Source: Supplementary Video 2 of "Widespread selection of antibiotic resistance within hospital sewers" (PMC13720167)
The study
The authors collect wastewater from Swedish hospitals and municipal treatment plants, test whether it favours antibiotic-resistant Escherichia coli, and look for the chemicals responsible. Part of the work uses fluorescent reporter strains to see how sterile-filtered hospital wastewater affects living cells.

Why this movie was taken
It is a control in a set of four (untreated, CCCP, two hospital wastewater samples) used to check for effects on the membrane potential. The cells are E. coli RC1 (minCDE deleted) carrying plasmid pFX9, which expresses GFP-MinD and MinE and is induced with 10 µM IPTG. Green shows where GFP-MinD, a protein that helps regulate the cell division site, is located. Here the cells were treated for 30 min with 100 µM CCCP, a proton ionophore, before filming. Single panel, widefield fluorescence, 100× oil objective; one image every 15 s for 2 min (9 frames). No scale bar or clock is visible.

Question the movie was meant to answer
How is GFP-MinD distributed in CCCP-treated cells, and does that distribution change over time?

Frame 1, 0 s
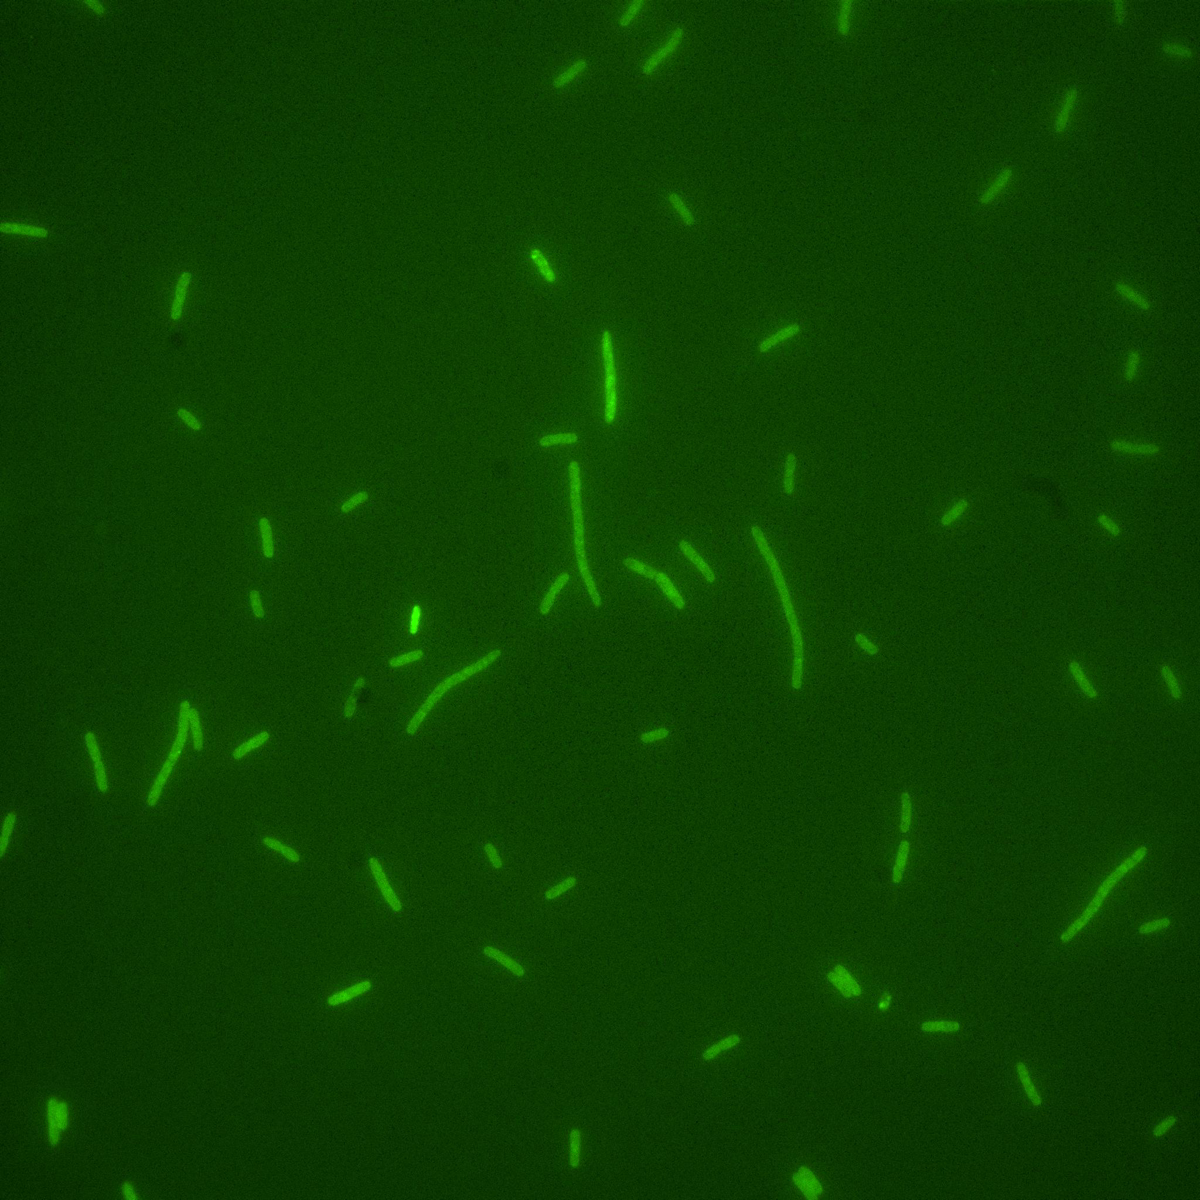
MinD is an ATPase that, when bound to ATP, dimerises and inserts an amphipathic helix into the inner membrane. MinE then stimulates ATP hydrolysis and releases it. In energised E. coli, these cycles make MinD gather at one pole and then the other, typically over tens of seconds to a minute or so. Normally, MinD carries the division inhibitor MinC, keeping FtsZ rings away from the poles. These cells lack chromosomal minCDE and regain only GFP-MinD and MinE, so the pattern can form without MinC's block on polar division. That probably explains the mix of short rods and long filaments, a typical min phenotype.

CCCP carries protons across the membrane and collapses the proton motive force. Earlier work found that membrane potential is needed for efficient MinD binding and that CCCP stops MinD oscillation (PMC3793866), so the movie asks whether the pattern survives here.

After 30 min in CCCP, GFP-MinD is spread along nearly the full length of most cells, filaments included, with slight mottling but no clear polar caps or repeated bands. In the companion untreated film, about 70% of isolated rods are visibly capped in the first frame, so polar organisation is already absent here. Widefield cannot cleanly separate cytoplasmic protein from evenly membrane-bound protein, and reduced ATP could contribute. A few short cells differ: one above the filaments and a very short one carry compact spots near a pole. Another is much brighter, perhaps holding more reporter, and saturates the image, hiding how its protein is arranged.

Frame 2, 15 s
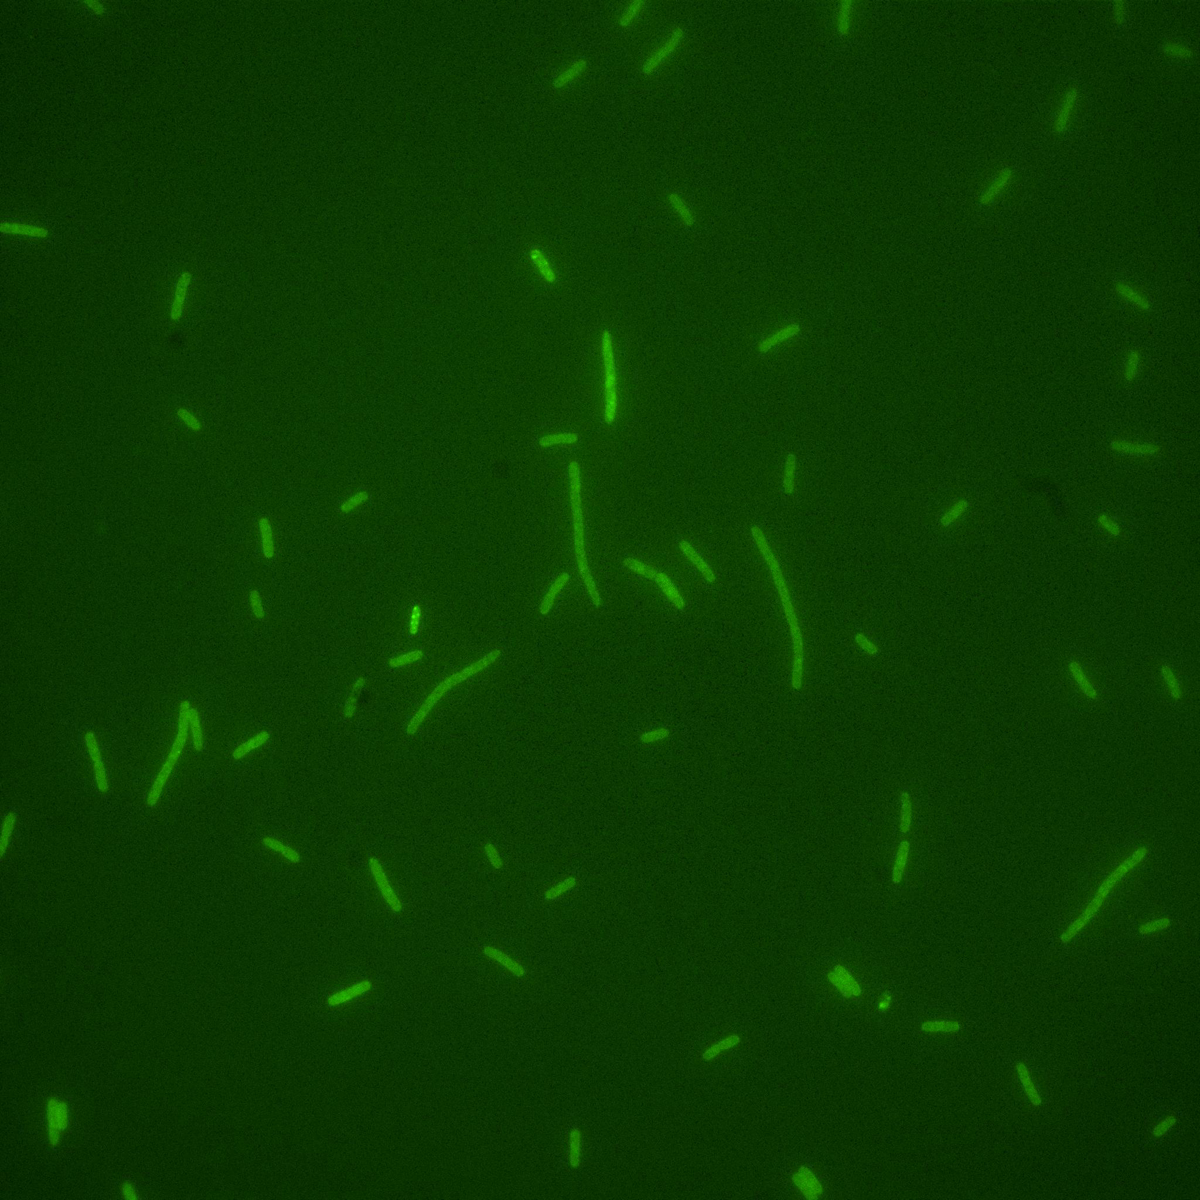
GFP-MinD stays spread along the cells, with no pole-to-pole transfer in rods and no bands forming or shifting in filaments. Fifteen seconds is too short to judge by transfer alone: in the companion untreated film, only about one capped rod in seven has its cap at the opposite pole 15 s later. The stronger evidence is that these cells have no caps to transfer, whereas most untreated rods show one in any frame. Patterning therefore looks absent, although molecules could still be exchanging on and off the membrane evenly. Cells dim by about 10%, alongside the background, which fits bleaching rather than MinD loss.

The exception is the very bright short cell, which loses at least a quarter of its signal and now shows discrete spots along its length. The spots need not be new, because the cell saturated the first image and they could have been hidden in that glare. A fast-bleaching component, such as autofluorescence, or escape of soluble GFP-MinD from a damaged cell could explain the extra loss, leaving clustered protein behind. My suggestion that it simply holds more reporter is less secure. Its scattered spots do not resemble a polar oscillation.

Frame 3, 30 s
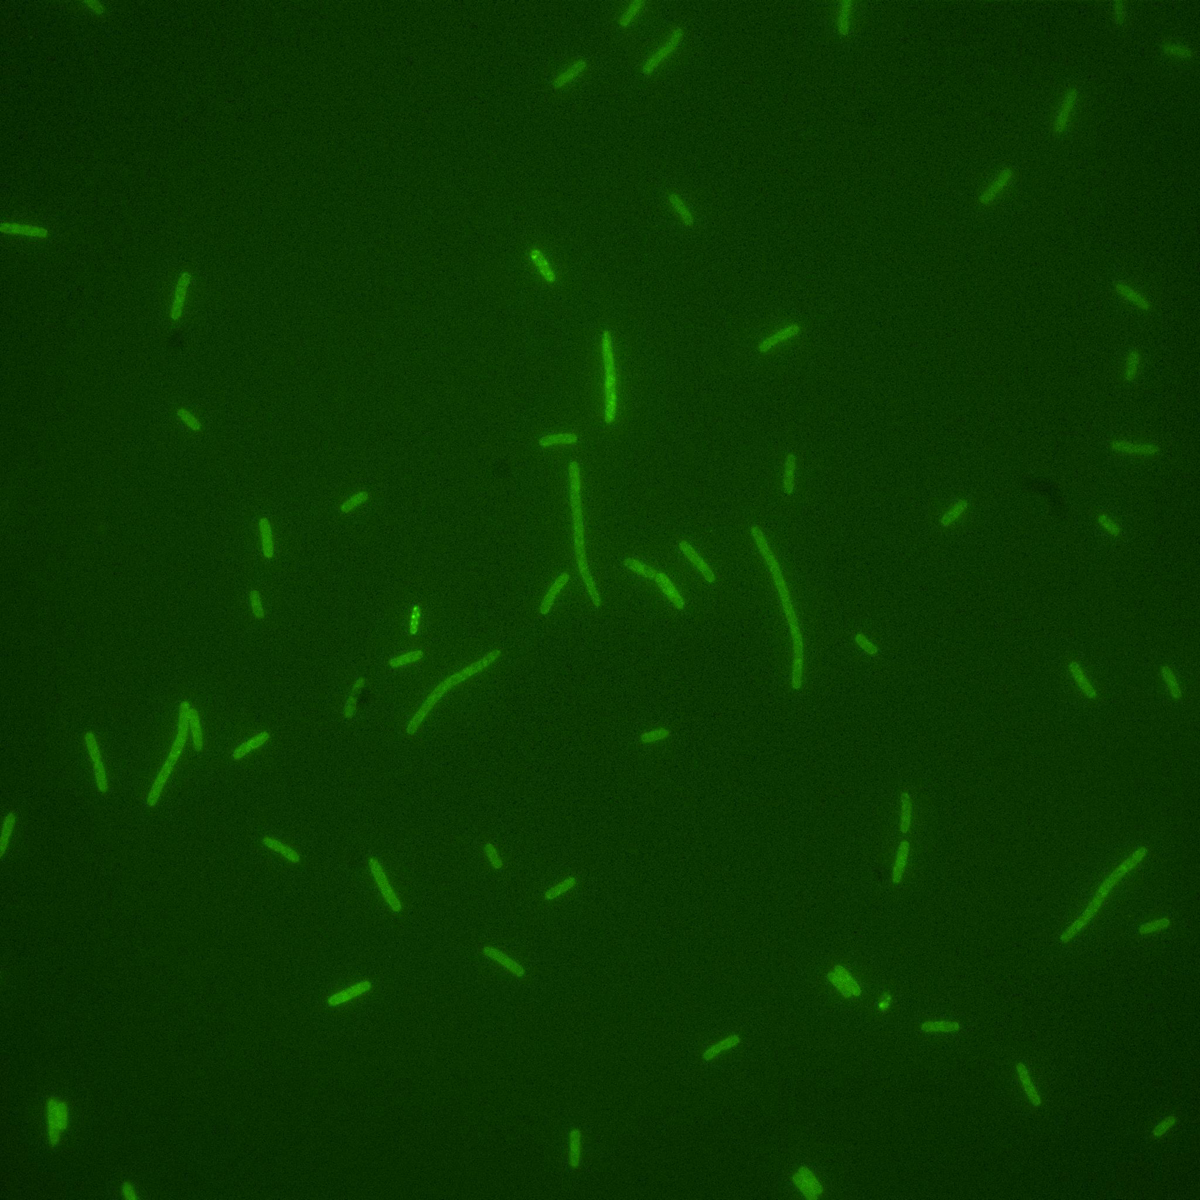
GFP-MinD remains spread along the cells and still does not swap poles or form moving bands. In the companion untreated film, about a third of capped rods have moved their cap to the opposite pole after 30 s, so some transfers should have been seen in a population that was still oscillating. A much slower oscillation would not explain their absence either, because slowed cells should still hold caps or bands. This strengthens the case that MinD and MinE are no longer coordinating binding and release along the cell.

In the bright short cell, the spots keep their places while the diffuse signal between them fades further, still faster than in its neighbours. The loss is continuing at a slower rate rather than being finished in one step, which fits fast bleaching but would also fit slow leakage. Another short cell above the filaments keeps its bright spot near the same pole. Such fixed spots fit clustered or aggregated GFP-MinD better than a polar zone being assembled and dismantled by MinE. The further slight dimming elsewhere again fits bleaching.

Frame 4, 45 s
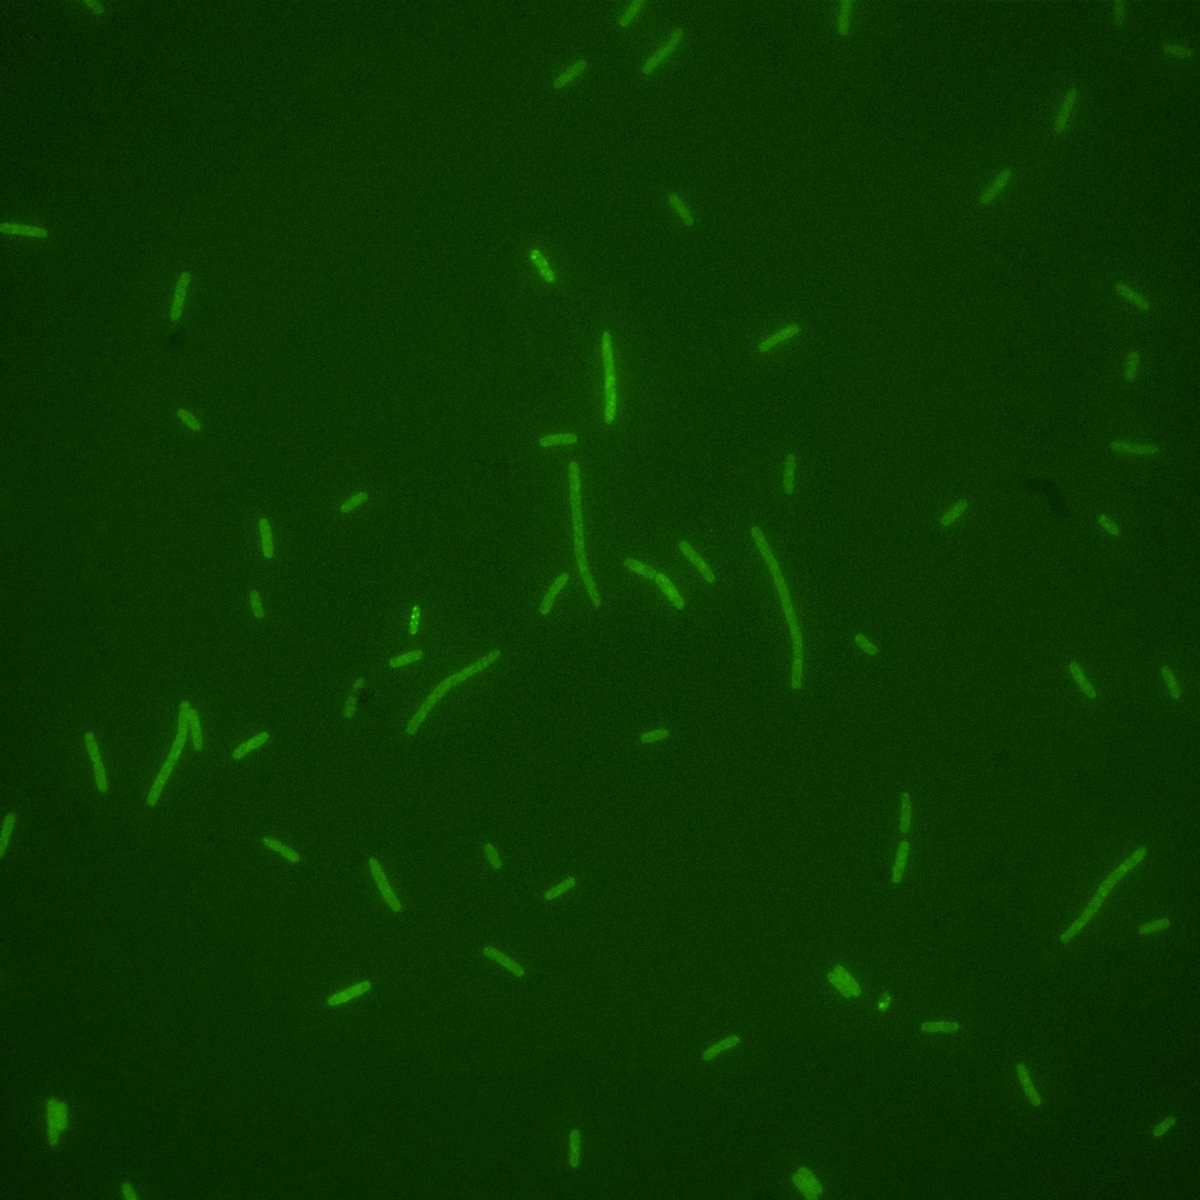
GFP-MinD did not visibly redistribute in this interval. Rods still show no exchange between poles, and the long filaments carry no travelling or standing bands. The shorter, brighter filament in the middle stays mottled and about 10% brighter in the same half, so this is a stable unevenness rather than a MinD zone being built and then stripped by MinE. It could reflect small membrane-bound clusters, or soluble protein partly excluded by nucleoids; its dimmer end also tapers, so cell thickness could contribute. Widefield cannot decide between them.

The bright short cell keeps its row of spots. The short cell above the filaments keeps its polar spot along with weaker ones farther down its length, so its protein is clustered at several sites rather than only at the pole. In both cells, fixed positions continue to favour aggregates or long-lived clusters. Over 45 s, nearly half of capped rods in the companion untreated film change poles, while no rod here does, so ordinary oscillation is increasingly hard to reconcile with these cells. The movie cannot separate lost membrane potential from low ATP as the cause.

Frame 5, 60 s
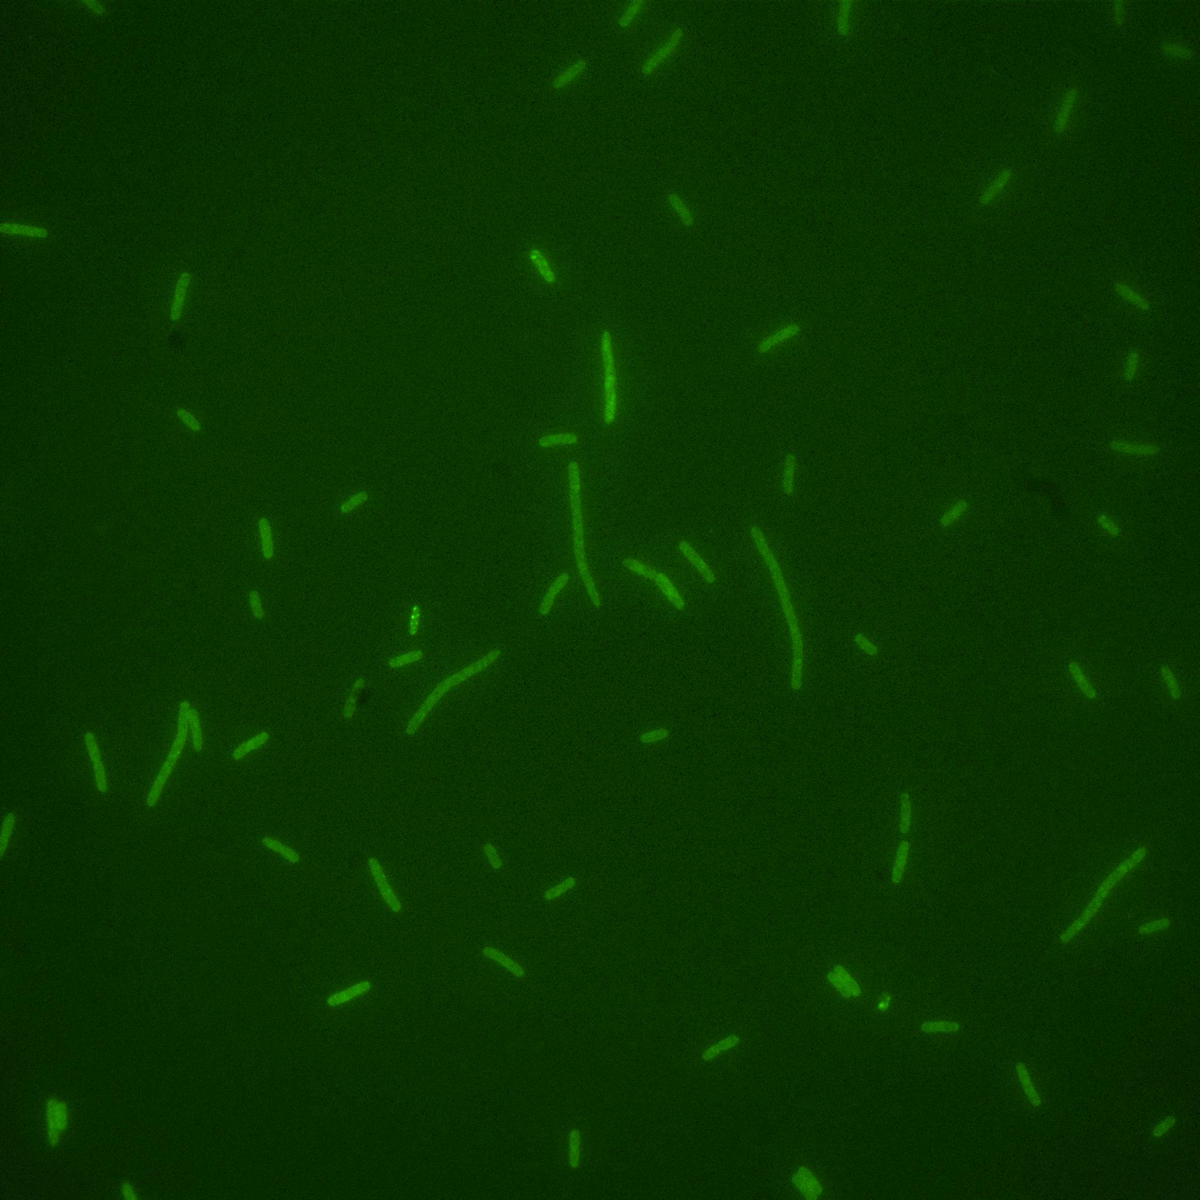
GFP-MinD did not visibly redistribute. The movie now spans a full minute, over which more than half of capped rods in the companion untreated film move their cap to the other pole, yet here the rods have built no polar cap and the filaments no bands. A fast oscillation matched to the 15 s sampling cannot explain this, because unsynchronised cells would still show caps at different poles within each frame. GFP-MinD is therefore nearly even along most cells, with no visible local excess for MinE to strip away; whether it is mostly on the membrane or in the cytoplasm cannot be read from these images.

The short cell with the row of spots and the one above the filaments keep their clusters in place, and the middle filament stays brighter in the same half. Even there, nothing suggests MinE-driven release and rebinding elsewhere. Steady images cannot show whether individual MinD molecules are still exchanging; that would need photobleaching recovery.

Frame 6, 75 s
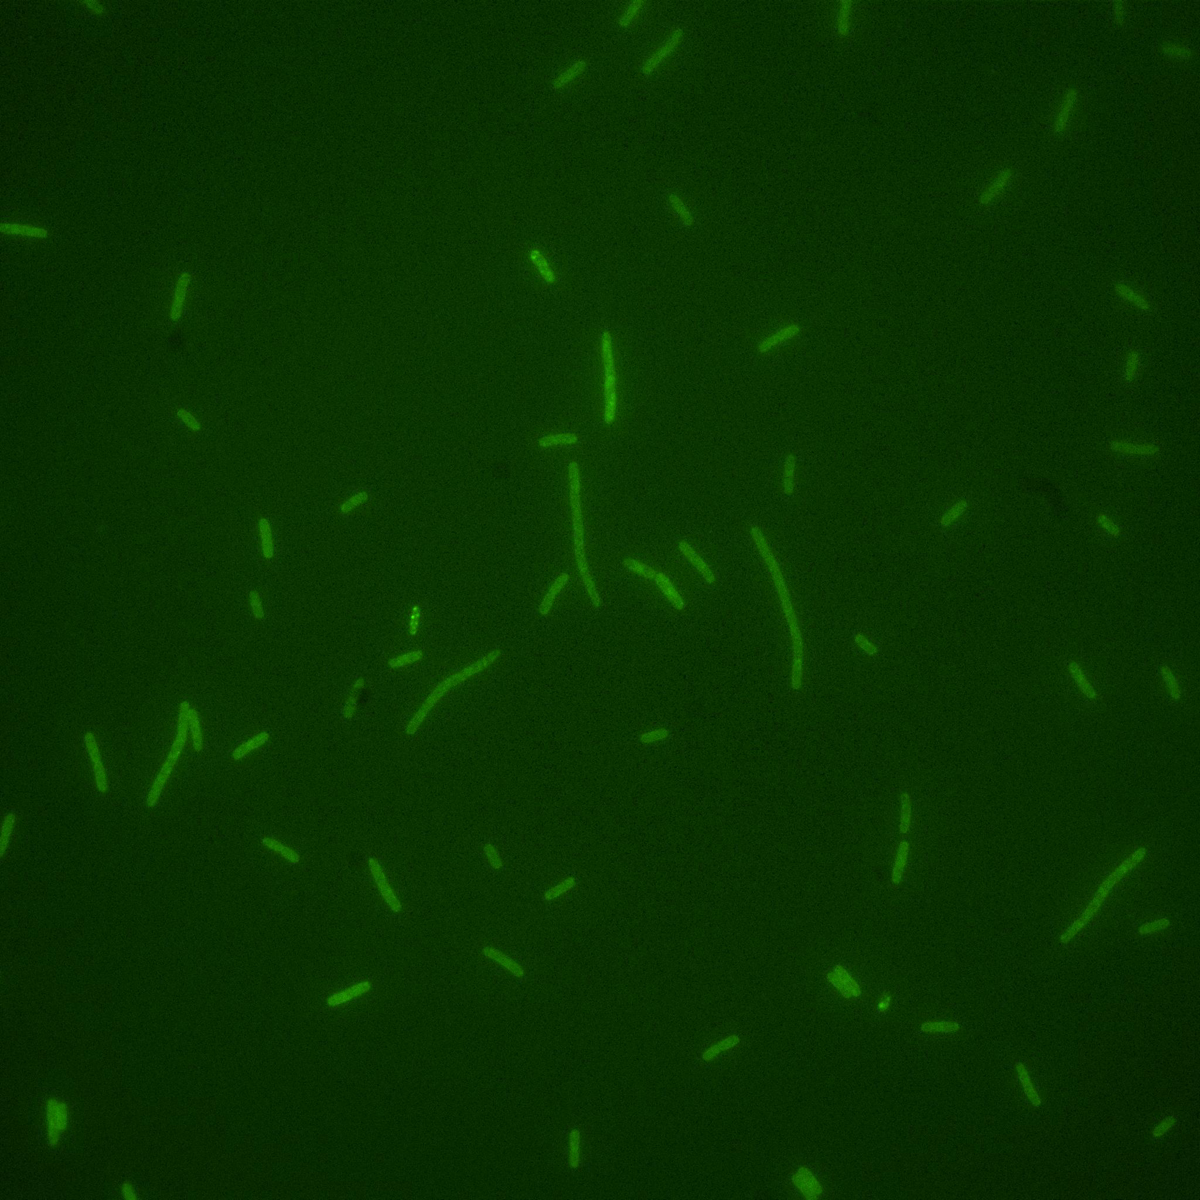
GFP-MinD did not visibly redistribute in this interval: rods still build no polar caps and filaments no bands, and the slight further dimming is shared across the field, as expected from bleaching. Cell length is unlikely to explain the missing pattern. Energised filaments normally carry an oscillating striped pattern (PMC1484588), and in the companion untreated film both short rods and elongated cells redistribute GFP-MinD over time, whereas here both are nearly even and steady. That points to a shared fault in the MinD-MinE cycle: weaker membrane binding after CCCP, lower ATP, failed release by MinE, or a combination.

The short cell with the row of spots and the one above the filaments keep their clusters in place, so these still look long-lived rather than cycling.

